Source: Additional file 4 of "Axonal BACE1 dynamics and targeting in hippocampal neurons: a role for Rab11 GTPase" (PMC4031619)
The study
The authors use live imaging of mouse hippocampal neurons, in culture and in brain slices, to study where the Alzheimer's disease enzyme BACE1 is located and how it travels in dendrites and axons.

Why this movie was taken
To view BACE1 together with Rab11b, a GTPase used as a marker of recycling endosomes, in living cells. Cultured neurons (DIV14, from E17 embryos) were co-transfected with BACE1-YFP (green) and mCherry-Rab11b (red); both channels were recorded simultaneously at 37°C. Top block: a dendritic branch; bottom block: an axon. Each block shows BACE1 alone and Rab11b alone (both inverted, dark = signal), then the colour overlay. Anterograde is to the right. Pink and blue arrowheads were added by the authors. Acquired at 1 frame/s. Each block has its own printed clock, apparently min:s: dendrite 00:19 to 02:18; axon 00:00 in the first frame and 00:39 in the last (the axon clip may be repeated; this is unsure). Scale bar 20 µm.

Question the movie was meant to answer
How do the BACE1 and Rab11b signals behave over time, and relative to each other, in a dendrite and in an axon?

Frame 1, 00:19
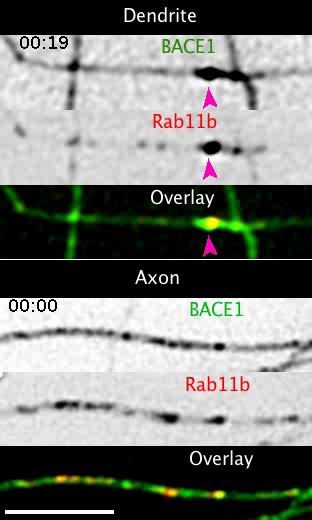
BACE1 is a transmembrane protease that makes the first cut in APP on the way to amyloid-β, working best in acidic endosomes, so its route through the neuron helps decide where it meets its substrate. After endocytosis, BACE1 can be sorted to lysosomes or enter recycling endosomes, where Rab11 GTPases recruit effectors and motor adaptors that form carriers and move cargo along microtubules. Axonal microtubules point mostly plus-end outward, whereas dendritic ones are mixed, so the same carriers could behave differently in each. The experiment asks whether BACE1 and Rab11b share carriers, and whether those carriers move.

In the dendrite, Rab11b is concentrated in one large body about 3 µm long, probably a swollen endosome or a cluster of endosomes too close to resolve. BACE1 is strongly enriched there too, but extends beyond it toward a crossing neurite and fills the shaft more evenly; smaller Rab11b puncta dot the branch. In the axon, BACE1 forms a nearly continuous, beaded line and Rab11b is patchier. Some spots carry both, one bright BACE1 spot has little Rab11b, and one Rab11b-rich spot has comparatively modest BACE1. The two proteins therefore overlap partially, in overexpressing cells; a single frame cannot show whether they travel together.

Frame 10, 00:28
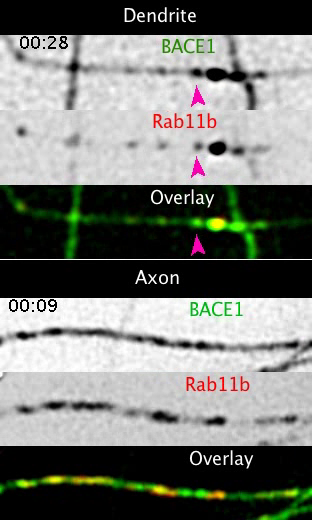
The bright axonal BACE1 carriers are moving without a matching Rab11b peak. One that overlaps a Rab11b patch at 00:00 leaves anterogradely, covering about 11 µm by 00:04 (roughly 2.7 µm/s), while the patch stays behind. A second advances about 14 µm over nine seconds, slowing between 00:03 and 00:06 as it reaches another Rab11b cluster, then continuing. The persistent direction and speed point to fast microtubule transport, probably kinesin-driven, on vesicles with little Rab11b. The cluster may be where cargo pauses, or only a crowded stretch. At least one overlap in the opening frame was thus a carrier passing a nearly stationary Rab11b compartment. A much weaker BACE1 spot behaves differently: it runs retrogradely about 3 µm from 00:04 to 00:06, meets a faint Rab11b punctum, and both edge back anterogradely by 00:08. Axonal BACE1 is therefore not all one-way, nor always apart from Rab11b.

In the dendrite, a small punctum containing BACE1 and faint Rab11b resolves from the large body on its retrograde side, as that body shifts about 1 µm anterogradely. This could be fission of a recycling carrier or separation of endosomes previously too close to resolve.

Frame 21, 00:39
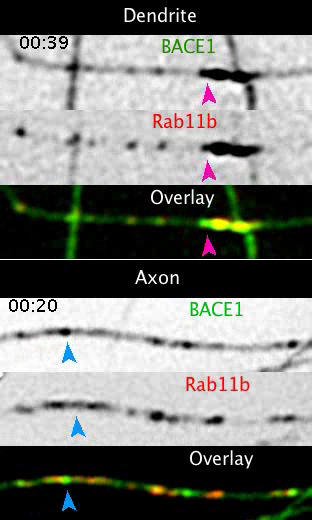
Dendritic endosomes holding both BACE1 and Rab11b are drawing together, within a few micrometres. The fainter Rab11b puncta on the anterograde side consolidate by about 00:32, then gain Rab11b and join the large body into a two-lobed structure matching BACE1's outline. Membrane passing from the body, or endosomes tethering or fusing, would explain this; blur and display saturation prevent a choice. The retrograde-side punctum touches the body, separates and is joined again by 00:37, so it does not support my earlier idea of a recycling carrier departing. The looser arrangement shown between 00:35 and 00:37 is clocked 00:18, so it is an out-of-order image and not a brief reversal.

In the axon, another BACE1 carrier enters from the cell-body side, creeps forward until about 00:16, then speeds up anterogradely, covering roughly 9 µm between 00:14 and 00:20. Rab11b patches along its path largely hold position and no clear Rab11b peak travels with it. Its slow start probably reflects pausing before sustained motor-driven transport. The earlier, slower carrier meets Rab11b differently: faint Rab11b shifts about 3 µm anterogradely with it from 00:13, and at 00:16 the BACE1 stops at the far end of a distal Rab11b patch, where it still sits at 00:20. A Rab11b-rich stretch can thus coincide with a stop, though the movie does not show what holds the carrier.

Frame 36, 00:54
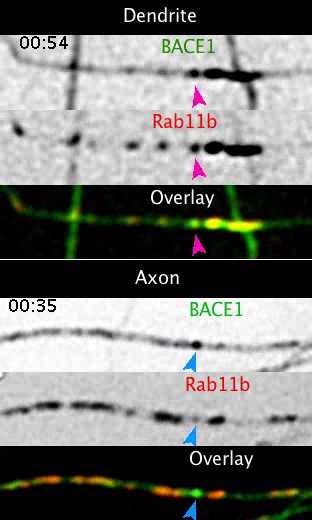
Different modes of movement now run side by side. In the axon, the marked BACE1 carrier travels anterogradely at a nearly even pace from 00:20 to 00:35 (about 1.6 µm/s), passing straight through the main Rab11b cluster at about 00:30. The cluster is therefore not an obligatory stop, and sustained kinesin-driven transport remains the likeliest explanation. By contrast, the carrier parked in the distal Rab11b patch stays until 00:25 and is gone by 00:26, so axonal BACE1 can wait several seconds in a Rab11b-rich stretch. A small Rab11b punctum just beyond the main cluster carries BACE1 with it: both peaks drift about 2 µm anterogradely from 00:21 to 00:27 and return by 00:30, and the Rab11b abuts the cluster by 00:35. Some axonal membrane thus holds both proteins and shuttles locally. The long-range carrier shows at most a faint Rab11b trace, including at 00:35, which bleed-through could explain.

In the dendrite, the two-lobed body holds its anterograde end while its retrograde end creeps outward. By 00:54 a punctum carrying both BACE1 and Rab11b is resolved beyond it. This revives the possibility of fission, but the punctum lies close by, so a thin tubule or a tethered endosome shuttling locally could look the same.

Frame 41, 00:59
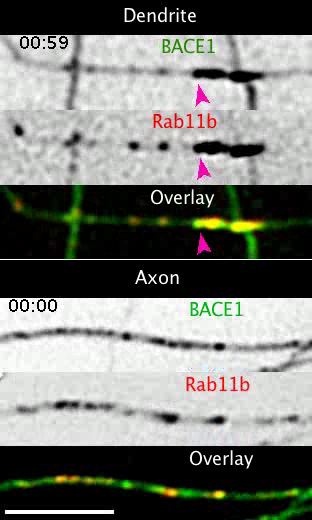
Dendritic membrane carrying both BACE1 and Rab11b is again exchanging locally rather than leaving. The small punctum moves about 1 µm further retrograde by 00:55, hovers, then returns and joins the near lobe by 00:58, so the note at 00:54 was too generous to departure by fission. A tethered endosome, or a tubule that extends and retracts, fits better; opposing motors on mixed-polarity microtubules could produce such reversals. Meanwhile the waist between the two lobes sharpens, suggesting two apposed endosomes, though saturation hides any connection.

In the axon, the BACE1 carrier covers about 8 µm in four seconds (roughly 2 µm/s). It overlaps the Rab11b punctum at 00:37, then moves beyond it by 00:39 with no clear Rab11b peak at its position, while the punctum stays behind. This strengthens the view that their overlap can be mere passage. The axon clock then resets to 00:00, and the opening arrangement reappears: the clip is repeating, so the carrier has not jumped back.

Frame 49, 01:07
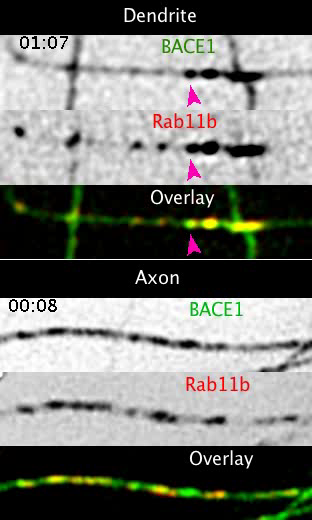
The dendritic compartment is loosening while its parts stay close together. The two lobes draw apart until a narrow gap opens between them, with BACE1 and Rab11b separating in step. This favours two neighbouring endosomes over one stably fused compartment, though a thin tubule too faint to see could still link them. From the retrograde side of the near lobe, a small punctum carrying both proteins re-emerges within seconds, is barely distinct around 01:04, and by 01:07 sits about 1 µm farther retrograde. Rab11b still bridges it to the lobe, so this remains local extension or tethering, probably with motors pulling against an anchor, and not proven fission.

The axon replays earlier seconds, so its carriers are not independent new evidence. On this second look, the main Rab11b cluster changes just as the slower BACE1 carrier reaches it: from 00:03 to 00:06 its bulk shifts about 2 µm retrograde, opposite to BACE1, and a small part becomes distinguishable on its anterograde side, while the carrier slows and then moves on. The cluster is therefore locally mobile, but not co-transported with that carrier. Whether the carrier's arrival caused the rearrangement cannot be told from one passage.

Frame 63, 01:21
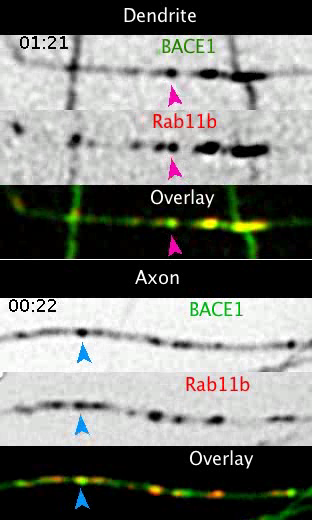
The small dendritic endosome now leaves the lobe, carrying BACE1 and Rab11b together. It stays pressed against the lobe until about 01:12, a clear gap opens in both signals by 01:14, and it creeps retrogradely before speeding up after 01:19 to roughly 0.7 µm/s. By 01:21 it has moved about 3 µm and abuts a resident Rab11b punctum that has little BACE1 and has barely shifted. Staying in step while isolated argues for a shared recycling carrier, so my view at 01:07 of purely local tethering now looks too cautious. Release of an anchor or fission of a thin connection, followed by motor pulling, probably explains the slow-then-faster departure. An unseen tubule or a later return remains possible, and contact with the resident punctum does not show fusion.

The axon is still replaying: its BACE1 carrier advances anterogradely across a largely stationary Rab11b patch, and its overlap with Rab11b at 00:22 is consistent with passage.

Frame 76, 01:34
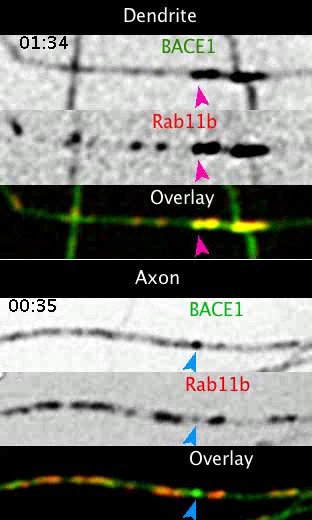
The small dendritic endosome makes a round trip, still carrying BACE1 and Rab11b together. It hovers by the resident Rab11b punctum, separating slightly at 01:23, then overlapping it by 01:27 as one elongated Rab11b patch. That contact does not hold: two Rab11b spots are resolved again at 01:30, and the carrier runs anterogradely, covering nearly 4 µm by 01:32 at about 1.8 µm/s, more than twice its speed on the way out. It takes the BACE1 signal with it while the resident punctum stays behind, so this looks like brief contact rather than lasting fusion.

From 01:32 the carrier abuts the near lobe, meeting a small, BACE1-poor Rab11b protrusion that had been visible there since about 01:24; membrane may be rejoining, though contact alone cannot show it. The reversal shows that the 01:21 departure was a local excursion, not onward export. Switching between opposing motors, or between oppositely oriented dendritic microtubules, could explain it; recoil of an unseen tubule is less likely but possible.

The axon remains a replay and adds no independent evidence.

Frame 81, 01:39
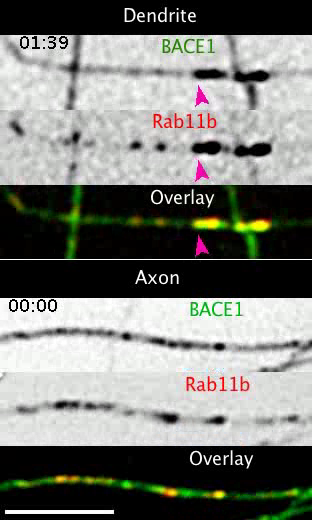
The returning dendritic endosome is absorbed into the near lobe's outline, and BACE1 and Rab11b change shape together. At 01:35 a waist still marks it off in both signals. By 01:36–01:37 the waist has gone and the lobe is a single compact body about 1 µm shorter. The lobe then lengthens retrogradely again at 01:38, and a shallow notch returns by 01:39. Close packing followed by renewed separation fits tethered endosomes jostling, or a reversible extension, better than complete fusion; saturation could hide their boundary.

The far lobe also develops a waist by 01:39, most clearly in BACE1 and the overlay, so it too may be several endosomes or a membrane under tension. A faint Rab11b spot recurs between the lobes, perhaps a small vesicle or a tubule bridging them. The Rab11b puncta on the retrograde side stay put, so the movement is local.

The axon replays the BACE1 carrier passing the Rab11b punctum, then restarts, adding no independent evidence.

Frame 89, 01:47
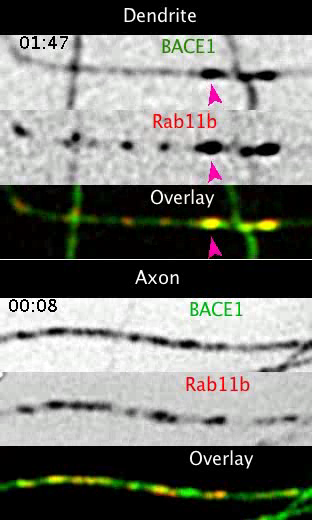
The small dendritic endosome is merging into the near lobe more lastingly, with BACE1 and Rab11b gathering together. A notch still marks it off at 01:40, but by 01:43 BACE1 forms one compact oval that holds through 01:47, while Rab11b keeps a short retrograde taper. My 01:39 emphasis on renewed separation therefore looks premature: fusion or very close docking is now more plausible, though saturation could still hide a boundary. The taper may be a residual tubule.

The far lobe creeps anterogradely by about 1.6 µm, widening the gap between lobes. Its two parts nearly come apart at 01:40–01:42, first in BACE1 and then briefly in Rab11b too, but by 01:43 signal again bridges them. They therefore behave like the near lobe and its punctum: neighbouring endosomes, or one membrane stretched unevenly, that part and re-join. A faint Rab11b spot persists between the lobes. On the retrograde side, one Rab11b punctum with little BACE1 moves about 1.5 µm retrogradely, mostly after 01:44, while its neighbour shifts only slightly the other way. These puncta are thus not permanently anchored, and Rab11b can move with little BACE1.

The axon replays earlier carriers and adds no independent evidence.

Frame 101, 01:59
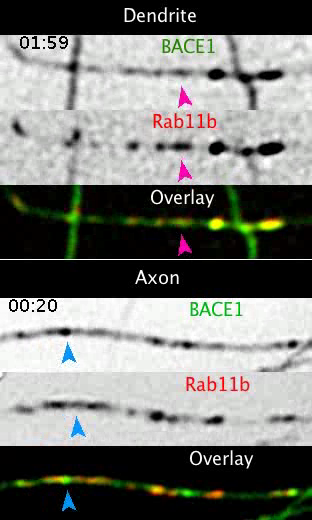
The dendritic endosome releases another Rab11b carrier retrogradely, so my leaning at 01:47 toward lasting fusion or docking needs qualifying. The retrograde taper becomes a notched extension by 01:51, still joined at 01:55. By 01:57 it is a distinct, elongated body touching the lobe; it barely moves to 01:58, then covers about 2 µm in one second, leaving a clear gap at 01:59. It now abuts the resident Rab11b punctum, while the lobe is left shorter and rounder. A hold followed by a sudden run fits a tubule drawn out by a motor and then severed, although release of a docked endosome could look alike.

BACE1 is present along the carrier but faint, and most stays in the lobe. The carrier may therefore be a newly formed one, or the earlier endosome after losing BACE1; spreading a small amount over a longer shape would also dim it. The far lobe's waist narrows again as its anterograde part moves outward. The resident punctum that had wandered by 01:47 is back in place by 01:49, so that too was a local excursion.

The axon is still replaying and adds no independent evidence.

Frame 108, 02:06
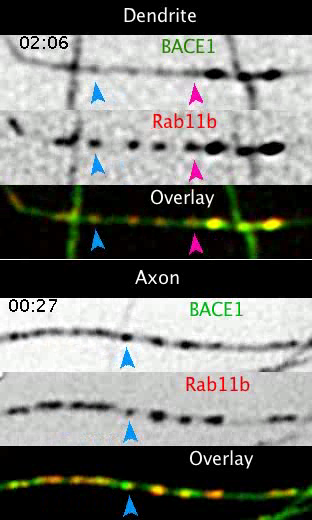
The dendritic Rab11b carrier appears to divide its cargo between opposite directions. Its anterograde part returns within a second to abut the near lobe and joins its outline by 02:01; a small Rab11b punctum re-emerges there by 02:03 and stays bridged to the lobe. Meanwhile the resident punctum where the carrier had docked darkens, then stretches retrogradely, the next resident swells by 02:03, and a punctum leaves it, covering roughly 4 µm between 02:04 and 02:06 at about 2 µm/s. The relay of swelling and the residents left in place suggest one motor-driven vesicle pausing at and passing them, though it could have budded from the second resident. My 01:59 single carrier was thus probably two overlapping carriers, or one that split.

This traveller holds little BACE1, which stays in the lobe, so Rab11b recycling traffic can move largely without it. Another Rab11b spot leaves the bend by 02:05 and runs about 3 µm anterogradely in the last second, reaching the edge of the crossing neurite. Fast runs both ways in one branch fit mixed-polarity microtubules.

In the replaying axon, the faint Rab11b beneath BACE1 at 00:27 was already there at 00:20, so this overlap is passage.

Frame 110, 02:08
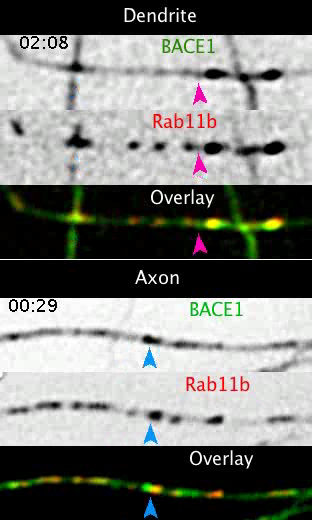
The dendritic Rab11b carrier reaches the crossing neurite, still speeding up to cover roughly 3 µm in one second, while the Rab11b spot approaching from the opposite side converges on the same place. By 02:07 they form one compact patch, which persists but broadens by 02:08. BACE1 also becomes more concentrated there; since the traveller held little, the other endosome probably supplies some of it. The two could be meeting, docking or simply passing, and the crossing neurite's own signal makes fusion impossible to establish.

At the near lobe, the small Rab11b punctum creeps retrogradely by a few tenths of a micrometre as its bridge thins to a faint link. This resembles another tubule being pulled toward scission, though earlier extensions also returned. Between the lobes, the far lobe's retrograde part loses Rab11b intensity and stretches, so that compartment is also being drawn apart.

The axon remains a replay: faint Rab11b stays behind as BACE1 moves on, supporting passage.

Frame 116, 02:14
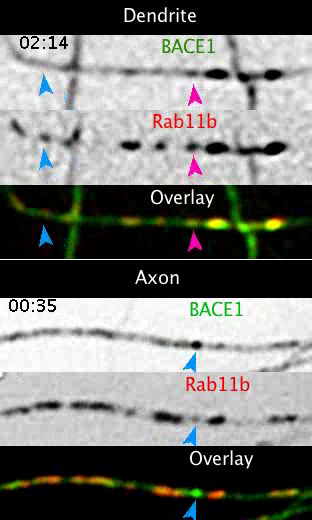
Two dendritic Rab11b carriers now leave the crossing neurite in opposite directions, which favours passage over the lasting fusion I left open at 02:08. One separates anterogradely by 02:09, carrying detectable BACE1, and covers several micrometres at roughly 2 µm/s or more. A faint resident Rab11b punctum just anterograde of the crossing, present throughout until now, is gone from 02:10 as this carrier moves on, so it may have been swept up. By 02:11 the carrier abuts the nearest brighter resident, and the pair persists as one elongated Rab11b patch, suggesting docking at a local stop; fusion is unresolved.

The other emerges retrogradely from 02:10, lingers beside the crossing, then jumps clear by 02:14, faint in Rab11b and with little BACE1. It is probably the earlier traveller continuing, although brief contact could have exchanged membrane, and the neurite's own signal hides that moment. Opposite fast runs in one branch fit motors working on mixed-polarity microtubules.

At the near lobe, the small punctum remains linked, so scission is still unproven. The axon replays BACE1 outrunning Rab11b and adds no independent evidence.

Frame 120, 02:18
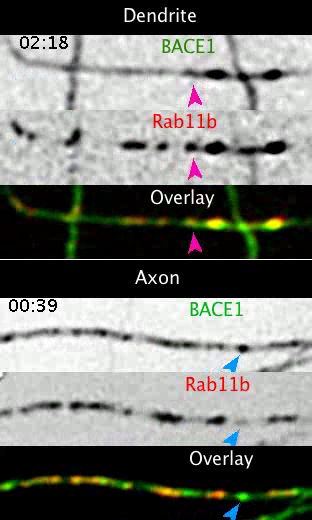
The retrograde Rab11b carrier makes a quick run and then parks in the dendrite's bend, with little BACE1. It covers nearly 2 µm by 02:15, slows to join the edge of a resident Rab11b patch at 02:16, and is a nearby spot that barely moves through 02:18. The authors' arrowhead runs on past it, so some membrane may have entered the resident; the frames cannot settle this.

At the local stop, the docked pair compacts at 02:15, then stretches by about 1 µm, mainly anterogradely, as its BACE1 spreads and dims. This argues against stable fusion: a motor is probably pulling it out, or two endosomes are separating. The near lobe's punctum stays linked, though by a thinner bridge at 02:15.

The axon's replay ends with BACE1 again outrunning Rab11b. Overall, dendritic endosomes often share both proteins and move in both directions with frequent stops, though some Rab11b carriers hold little BACE1. The bright axonal BACE1 carriers run anterogradely, mostly past Rab11b that holds position, but one parked for several seconds in a Rab11b patch and a small axonal punctum moved back and forth with both proteins.

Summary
BACE1 is a transmembrane protease that can pass through endosomes, where Rab11 GTPases help make recycling carriers. In the dendrite, a compartment rich in both proteins gathers nearby puncta and becomes two-lobed by 00:39. It then behaves like tethered endosomes or an extensible membrane: small parts pull out and return (00:54–00:58), the lobes separate by 01:07, and the far lobe nearly splits and re-bridges (01:40–01:43). One endosome carrying both proteins departs retrogradely by 01:14–01:21, but is back by 01:34. After 01:57 a Rab11b carrier with less BACE1 leaves the near lobe, and fast Rab11b runs of about 2–3 µm/s follow in both directions, with stops at resident puncta, while most BACE1 stays in the lobes. Opposing motors, or motors on mixed-polarity microtubules, probably explain these reversals.

In the axon, bright BACE1 carriers run anterogradely at up to 2–3 µm/s, mostly past Rab11b clusters that hold position (00:00–00:39). KIF1A, which moves BACE1 both ways in sympathetic axons at up to about 2.5 µm/s [PMC5132087], is a plausible motor. One carrier stops beside a distal Rab11b patch from 00:16 to 00:25, and a small punctum shuttles about 2 µm with both proteins. The later axon footage is a replay. Fusion and fission remain unproven because blur and saturation hide membrane connections.

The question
The movie answers partly. In this dendrite, BACE1 and Rab11b often share endosomes and change shape or move in step (00:59; 01:14–01:34). Movement is bidirectional, mostly short and often interrupted. Sharing is incomplete: the Rab11b traveller at 02:06 holds little BACE1. In this axon, the bright long-range BACE1 carriers have no clear accompanying Rab11b peak: one lies between Rab11b patches at 00:35 and beyond them at 00:39. Their faint Rab11b trace could be bleed-through. But Rab11b is not wholly static or separate there: some shifts about 3 µm with a carrier around 00:13–00:15, and local BACE1 also moves retrogradely (00:04–00:06). One overexpressing branch of each type, with 40 s of axon, cannot establish how general this is.

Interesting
1. BACE1 mostly stays in the dendritic lobe while Rab11b extends and leaves (01:57–02:06). Recycling membrane may be sorted away from BACE1. Confidence: moderate that the carriers are BACE1-poor, low for active sorting. Test: super-resolution imaging of endogenously tagged proteins, with photoactivated BACE1 to follow its exit.

2. The main lobes lie beside a crossing neurite, Rab11b persists at the other crossing, and carriers meet there at 02:07. Contacts could anchor or slow recycling endosomes. Confidence: low; two crossings may be coincidence. Test: map endosome stops against synaptic markers in many dendrites, then disrupt actin or myosin V.

3. Axonal Rab11b clusters mostly stay put as BACE1 passes, yet one BACE1 carrier parks in a Rab11b patch for about nine seconds. The clusters may be local endosome stations that some carriers visit and others skip. Confidence: good for the different movement, low for the stations or for any transfer of cargo. Test: co-image presynaptic markers and other Rab proteins, follow newly synthesised or surface-labelled BACE1, and photobleach the clusters to measure exchange.

